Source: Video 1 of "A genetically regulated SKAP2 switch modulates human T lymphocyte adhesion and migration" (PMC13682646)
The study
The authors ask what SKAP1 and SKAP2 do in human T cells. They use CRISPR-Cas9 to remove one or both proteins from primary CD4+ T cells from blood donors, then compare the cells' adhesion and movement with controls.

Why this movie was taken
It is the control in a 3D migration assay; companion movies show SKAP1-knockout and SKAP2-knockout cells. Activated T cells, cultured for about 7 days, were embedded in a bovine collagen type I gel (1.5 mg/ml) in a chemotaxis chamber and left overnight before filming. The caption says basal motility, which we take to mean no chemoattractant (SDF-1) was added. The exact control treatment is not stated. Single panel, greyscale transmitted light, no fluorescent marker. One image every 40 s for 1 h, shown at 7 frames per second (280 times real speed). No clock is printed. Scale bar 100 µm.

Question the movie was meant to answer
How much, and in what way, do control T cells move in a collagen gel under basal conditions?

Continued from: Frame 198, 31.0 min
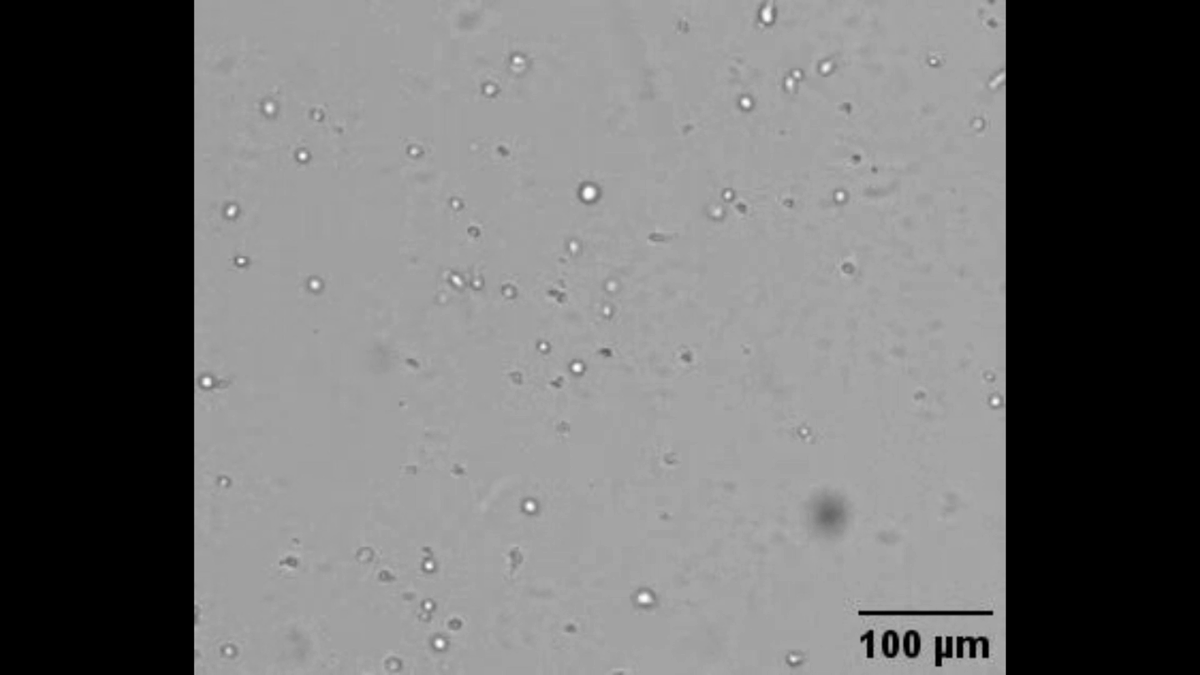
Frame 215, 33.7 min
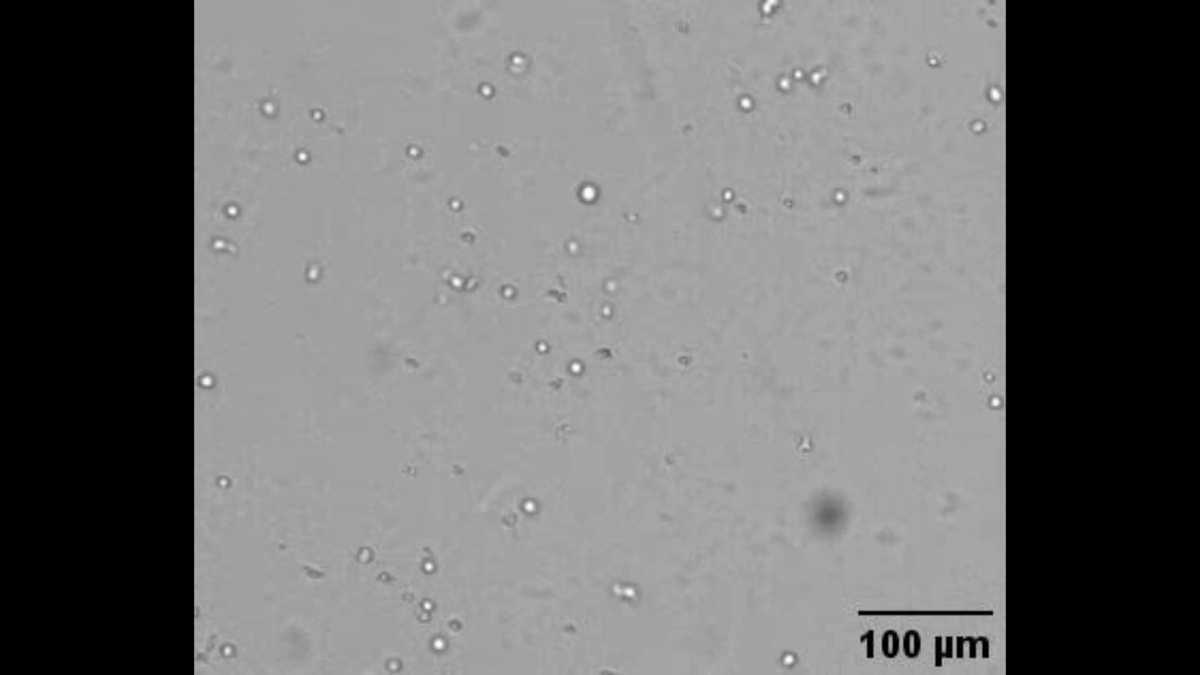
Contact and rounding turn out to be short pauses for some T cells. The lower-centre cell that had rounded becomes dumbbell-shaped by 33.2 min and shifts about 15 µm. It is probably squeezing its nucleus through a gap, though early division or overlap could look similar. At far left, the cell that had reached a stationary neighbour presses along it; a dark edge shows briefly on the neighbour's far side, at the border of the field, and is gone by 33.7 min. It probably slipped past and out of view, while the neighbour stays put.

The upper-left cell that had compacted by 31.0 min breaks symmetry again by 32.4 min and crawls about 20 µm, its bright body leading and a thin rear, probably the uropod, shortening behind it. Its rounding was thus a pause of a minute or two in a longer journey. The lower-half cell with the trailing rear sustains its bout, covering about 28 µm (roughly 10 µm/min) and ending compact beside a stationary cell. At upper right, one cell stretches, then forks after about 9 µm, suggesting competing fronts. Most others remain fixed.

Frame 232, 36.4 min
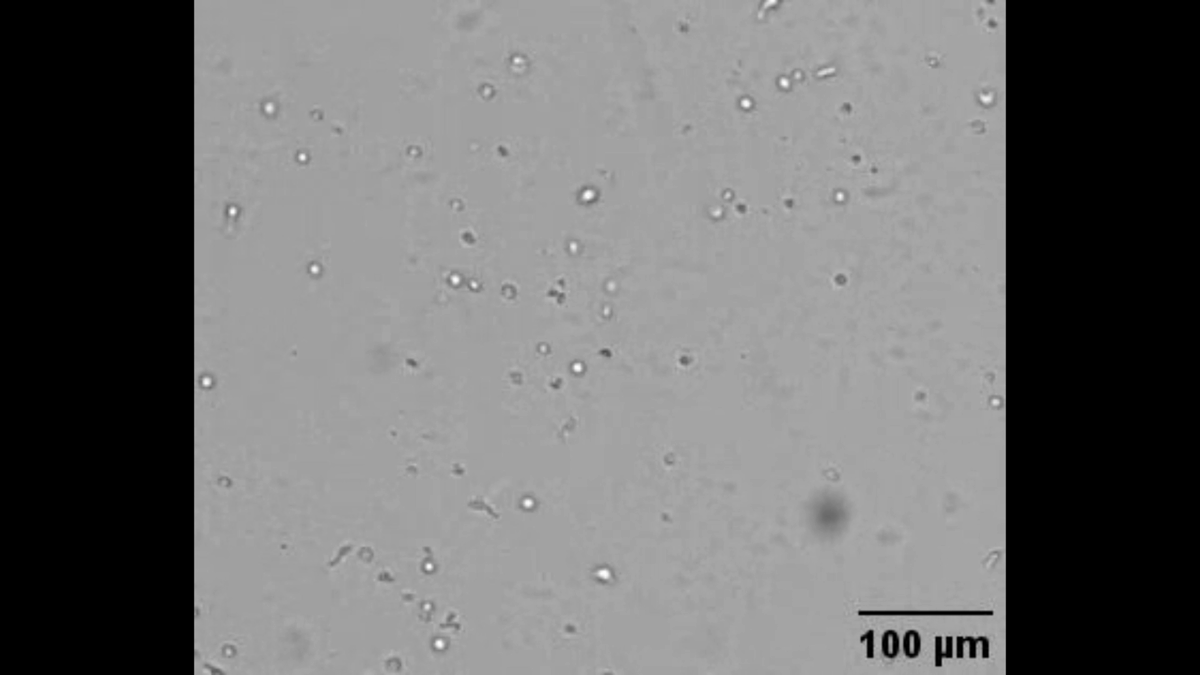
The motile T cells settle competing fronts by pulling the losers back. The dumbbell-shaped lower-centre cell draws into one body by 35.4 min and keeps crawling, about 20 µm in all. This supports a single cell squeezing through a gap and weakens the division and overlap readings. A forked cell above the large blurred spot narrows and travels about 30 µm (about 11 µm/min). The forked upper-right cell instead rounds up, then extends as a rod within the last 40 s, having barely advanced.

Contact again only delays movement. The lower-half cell that had ended compact beside a bright stationary one throws out three prongs by 34.6 min, stretches and leaves, gaining about 22 µm despite bunching up on the way. At far left, the cell that had resumed crawling reaches a stationary neighbour and touches it. Near the upper centre, the cell that began moving at about 25.7 min is still going, covering about 36 µm.

One cell leaves at the lower edge and another enters at the right. Many fixed cells change brightness together, probably through focus wobble, so brightness is a poor guide to cell state.

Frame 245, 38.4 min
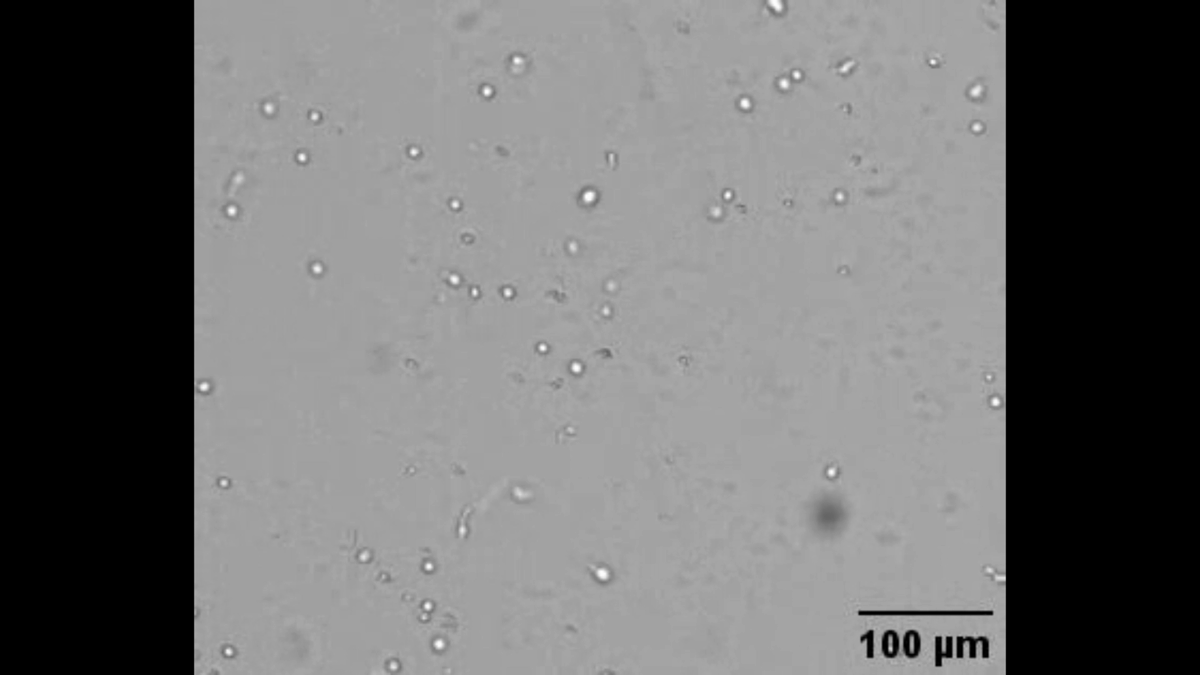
Contact with a stationary neighbour proves no barrier to a crawling T cell. At far left, the cell that had just touched its neighbour lies over or alongside it at 37.5 min, emerges on the opposite side by 37.8 min and runs clear, covering about 33 µm (roughly 16 µm/min). The neighbour stays put, so any adhesion between them was probably weak or brief.

In the lower left, an elongated cell bunches into prongs, then re-extends almost at right angles by 37.8 min, gaining about 17 µm. Probably one actin-rich front outcompeted the others. The faint streak behind it was already partly visible at 36.4 min, favouring a collagen bundle or path over a newly pulled tether. Beside it, the bright cell this crawler had paused against, round since the first frame, bends by 37.8 min and shifts about 9 µm. It breaks symmetry a few minutes after that contact, but the timing may be chance.

At upper right, the rod-shaped cell finally makes progress, about 15 µm. Most others hold still; their simultaneous brightening or fading after 37.5 min is a focus shift, not a cellular response.

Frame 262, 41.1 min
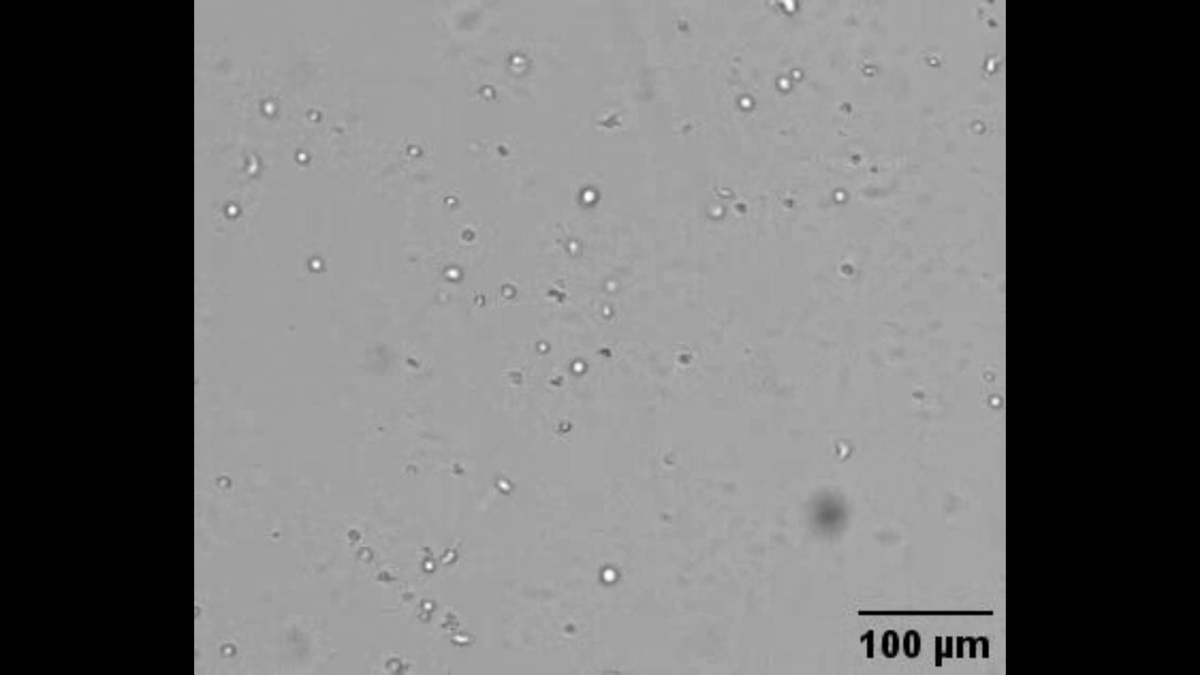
Basal crawling continues at its earlier pace, again in bouts. The lower-left cell that had turned sustains its new direction for about 27 µm (roughly 10 µm/min), then shortens beside a stationary cell, with a thin rear, probably the uropod, still pointing back along its path. Near the upper centre, a rod-shaped cell covers about 29 µm and becomes pronged by 41.1 min, probably as competing fronts test different gaps. It has now crawled almost without rest since 25.7 min.

Paused cells start again by polarising. The cell above the large blurred spot, round after its last run, elongates by 40.2 min, becomes lobed and then curved, and gains about 18 µm. Near the lower edge, the cell that squeezed out of the column and rounded up at about 23 min stretches after some 16 min at rest and shifts about 17 µm. At far left, the cell that had passed its neighbour compacts by 40.6 min and curves again as it moves on.

The faint streak shortens and fades as a second cell moves to its end, so a stable collagen bundle is less certain than I suggested; part of a cell, or a focus change, could explain it. Most neighbours remain fixed.

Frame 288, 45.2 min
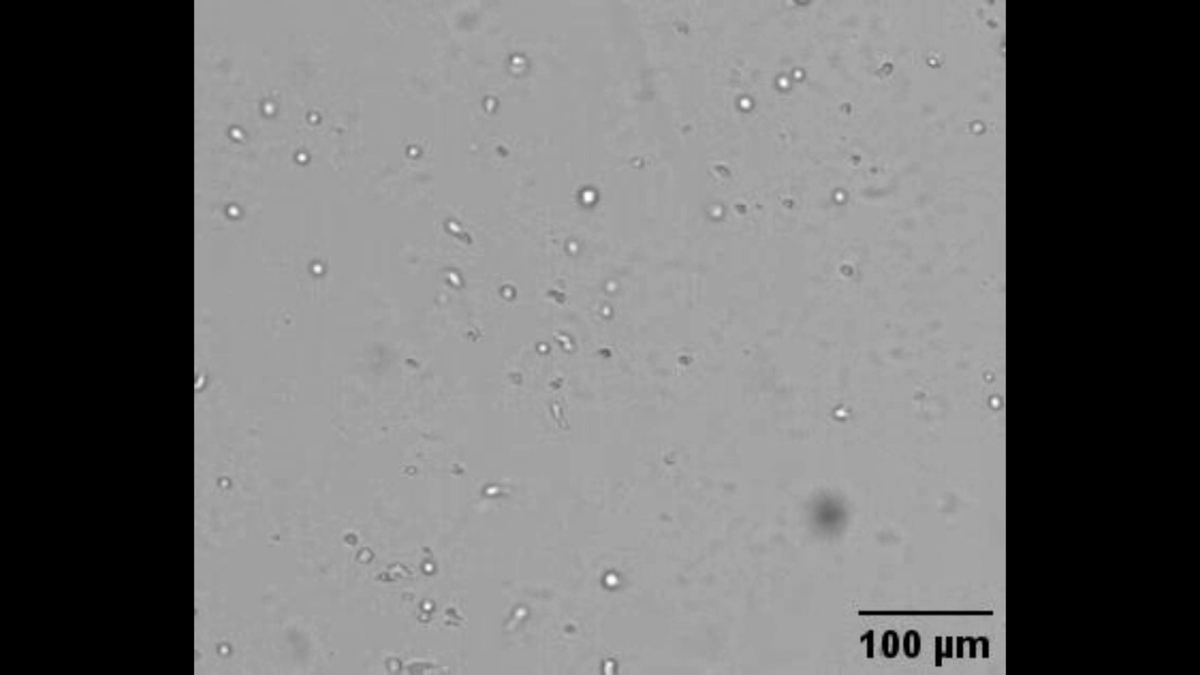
The crawling T cells treat stationary neighbours as obstacles to pass or pause against, and parked cells restart. In the lower left, a cell curves against a stationary neighbour by 42.5 min, lies over or alongside it at 43.1 min and is beyond it by 44.6 min. It covers about 38 µm and ends lobed against a second neighbour. Left of centre, another crawls about 20 µm and presses against a dark cell that stays put. Nearby, the cell that had stopped beside a stationary neighbour at 31.0 min is now clear of it and covers about 26 µm, so that halt was a pause of several minutes.

Near the centre, the bright cell that had rounded up after parting from its companion at about 19 min stretches between 42.5 and 43.1 min and gains about 20 µm in all. It had stayed round for more than 20 min, so a T cell can rest that long and keep a working motile machinery. A cell below it first becomes pronged, then a single rod, shifting only about 12 µm.

The pronged upper-centre cell resolves onto one axis by 42.5 min and travels about 38 µm, fitting one actin-rich front prevailing. The bright cell near the lower edge sustains about 44 µm (11 µm/min). Another cell enters at the left edge. Most neighbours remain fixed.

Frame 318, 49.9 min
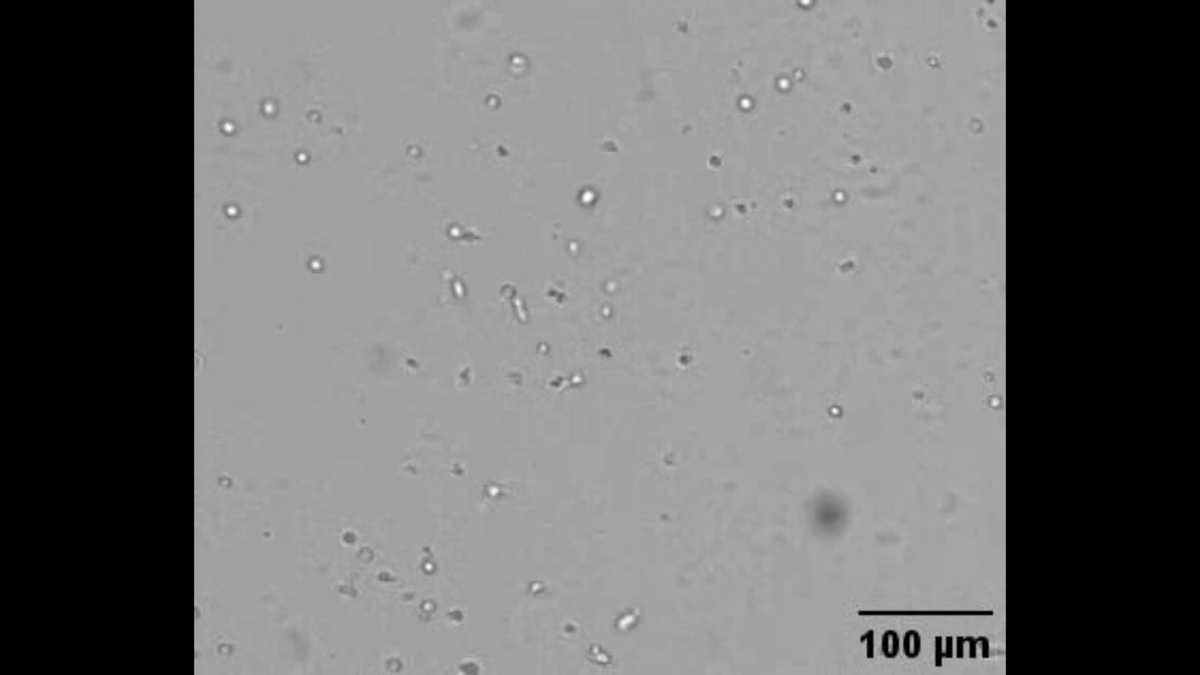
Some T cells reverse their direction outright, so net displacement alone understates how motile they are. Above and to the right of the large blurred spot, one cell crawls about 20 µm by 47.0 min or so, then heads back and ends round, only about 5 µm from where it began. Probably its actin-rich front collapsed and a new one formed at the former rear. With no chemoattractant presumed, nothing obvious would bias it onward.

Contacts again only delay crawling. The lobed lower-left cell squeezes past its second neighbour and emerges beyond it, about 40 µm away. A cell left of centre compacts against a dark neighbour by 46.8 min, stays for roughly two minutes, then slides to its side. Above it, the bright cell that restarted at 43.1 min travels about 40 µm, passing one round cell and reaching a second. Further left, the cell that had left its neighbour keeps crawling, another 32 µm.

In the lower half, the cell that had squeezed through as a dumbbell and then rested from about 36 min polarises again by 46.0 min, becomes three-pronged at 48.3 min, then re-extends, gaining about 32 µm. At upper left, the cell that had crossed much of the left half ends its journey, nearly still and round by 49.6 min. Most neighbours remain fixed.

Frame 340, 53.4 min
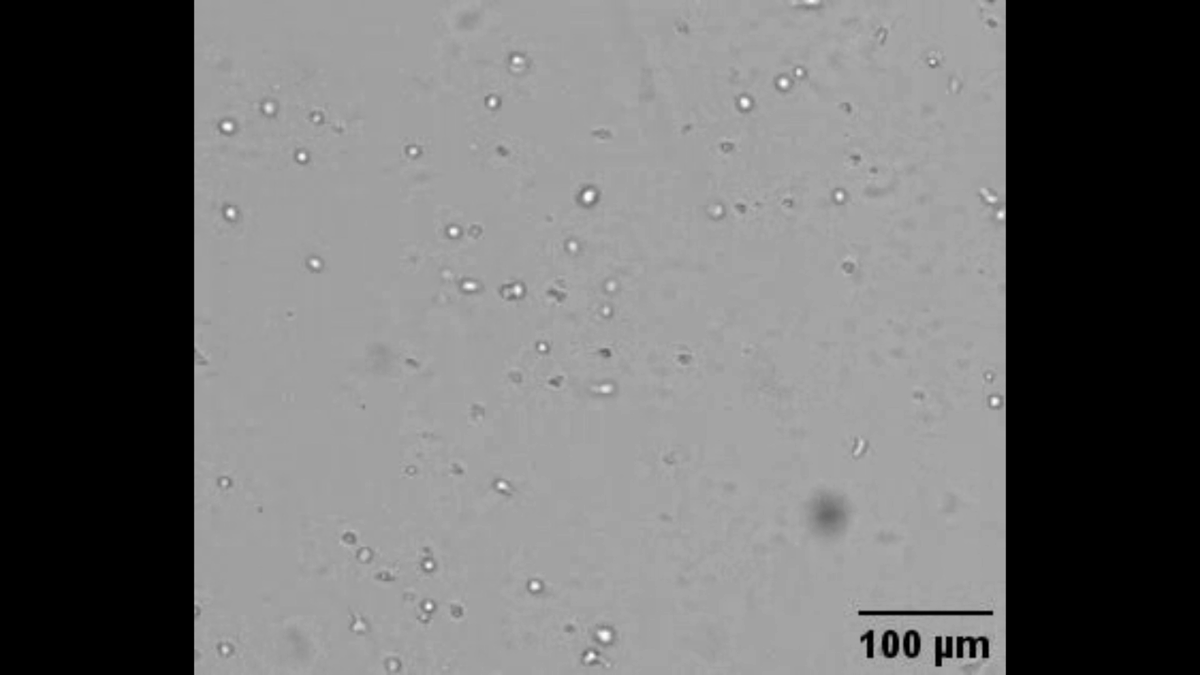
Reversal and rounding leave the T cells able to polarise again. The cell above the large blurred spot that had doubled back is stretched by 50.6 min and runs about 32 µm, ending curved. Its earlier halt was a reset, probably followed by a fresh actin-rich front.

Contact affects cells differently. Left of centre, one cell stretches away from its dark neighbour by 51.7 min, forks briefly and gains about 20 µm. Above it, another shortens, re-extends and slides partly around a stationary round cell, still beside it after 3.5 min. Weak adhesion or a shared gap could keep them together, though they may lie at different depths. Close by, a cell that had changed shape on one spot since the start at last moves toward this pair, by about 12 µm.

At upper right, one cell crawls about 35 µm (10 µm/min); it is probably the right-edge cell that had been round since about 31 min. A neighbour makes most of its 20 µm after 52.3 min. The cell that left its neighbour before 45 min adds another 28 µm on much the same heading. Near the lower edge, an elongated cell shifts about 20 µm and rounds by 52.3 min. Most others stay fixed.

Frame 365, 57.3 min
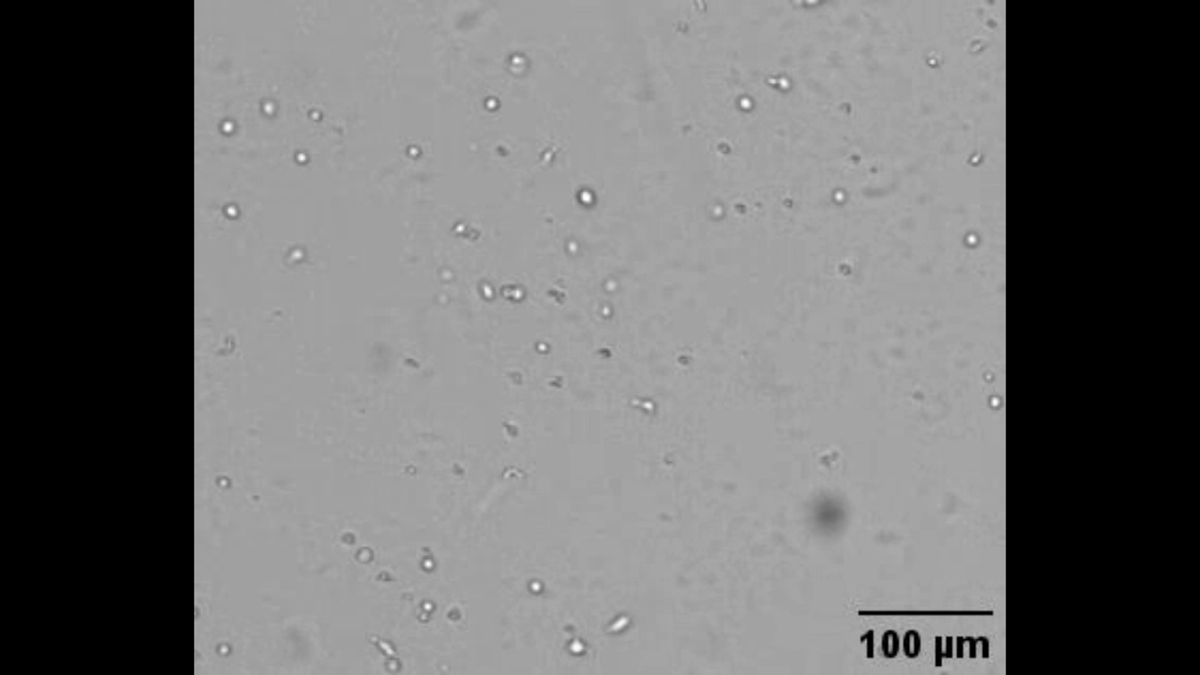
Contacts among these T cells keep breaking, and some apparent resting cells still hold a ready motile machinery. At the right edge, two nearly touching cells crawl in opposite directions, each covering about 30 µm. One is round and almost still after 55.4 min, while the other continues. At upper right, a small cell disappears from one side of a stationary neighbour, and a body appears on the opposite side by 57.3 min. It probably crawled past, though a new lobe of the neighbour could look similar.

The upper-centre cell travels about 42 µm (11 µm/min), rounding at 56.1 min and then re-extending on a steeper axis; it has now been crawling for over half an hour. Near the lower edge, a round cell stays put until 56.7 min, then elongates and shifts about 13 µm within 40 s, presumably after an actin-rich front stabilised. The cell above the large blurred spot turns again, gaining about 24 µm leftward through a compact stage.

Left of centre, the cell that had spent most of the hour on one spot edges about 11 µm further and swings its long axis as it nears two cells in contact, one of them the cell that slid around its round neighbour earlier. Most others remain fixed.

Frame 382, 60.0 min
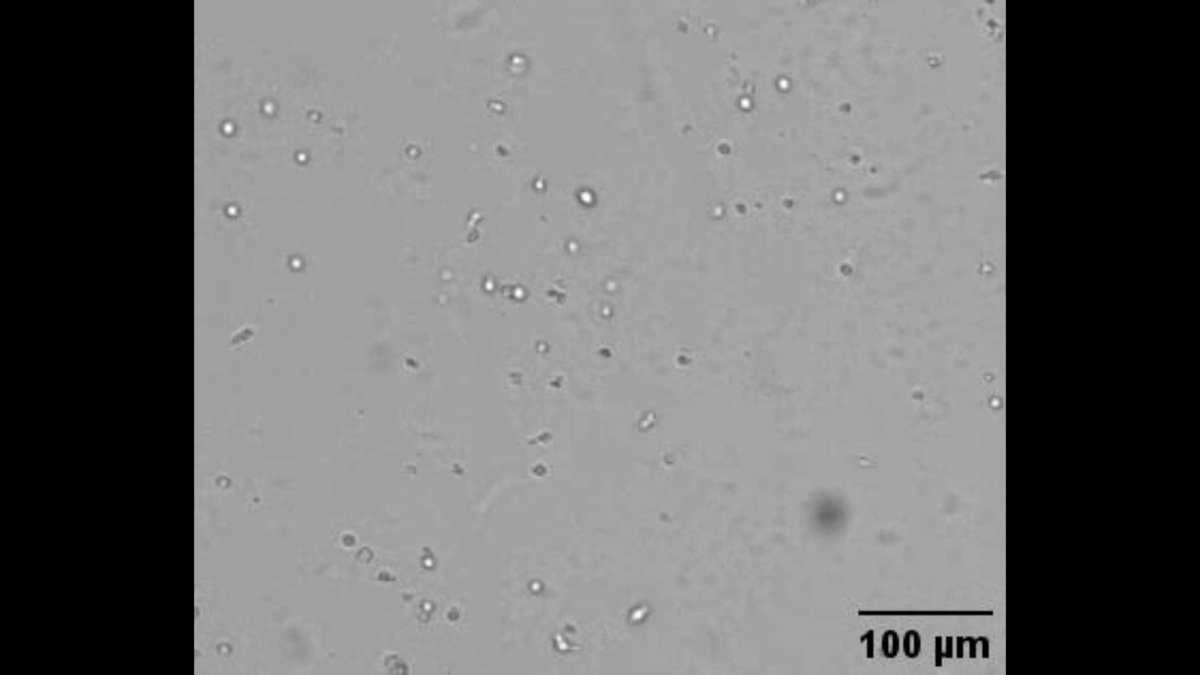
The T cells end the hour much as they began it: a minority crawl without a shared direction and most stay fixed. The small body at upper right stretches away from its stationary neighbour by 59.1 min and reaches a second cell, about 20 µm away. It was a separate cell, not a new lobe. The cell above the large blurred spot reverses again, running about 26 µm rightward. It probably collapsed one actin-rich front and built another, with no presumed gradient to stabilise either.

At the right edge, a cell almost still until 59.1 min elongates and moves about 17 µm in under a minute. In the lower half, the arched cell leaves the faint streak and rounds up, and the streak stays behind, again favouring a collagen bundle or path. Just above it, the cell that left its neighbour before 45 min still crawls, adding about 23 µm. The bright central rod turns through a compact stage, gaining only about 11 µm.

These controls thus show intermittent motility in which some bouts last a minute or two and others tens of minutes; whether integrins or SKAP proteins drive it requires the knockouts.

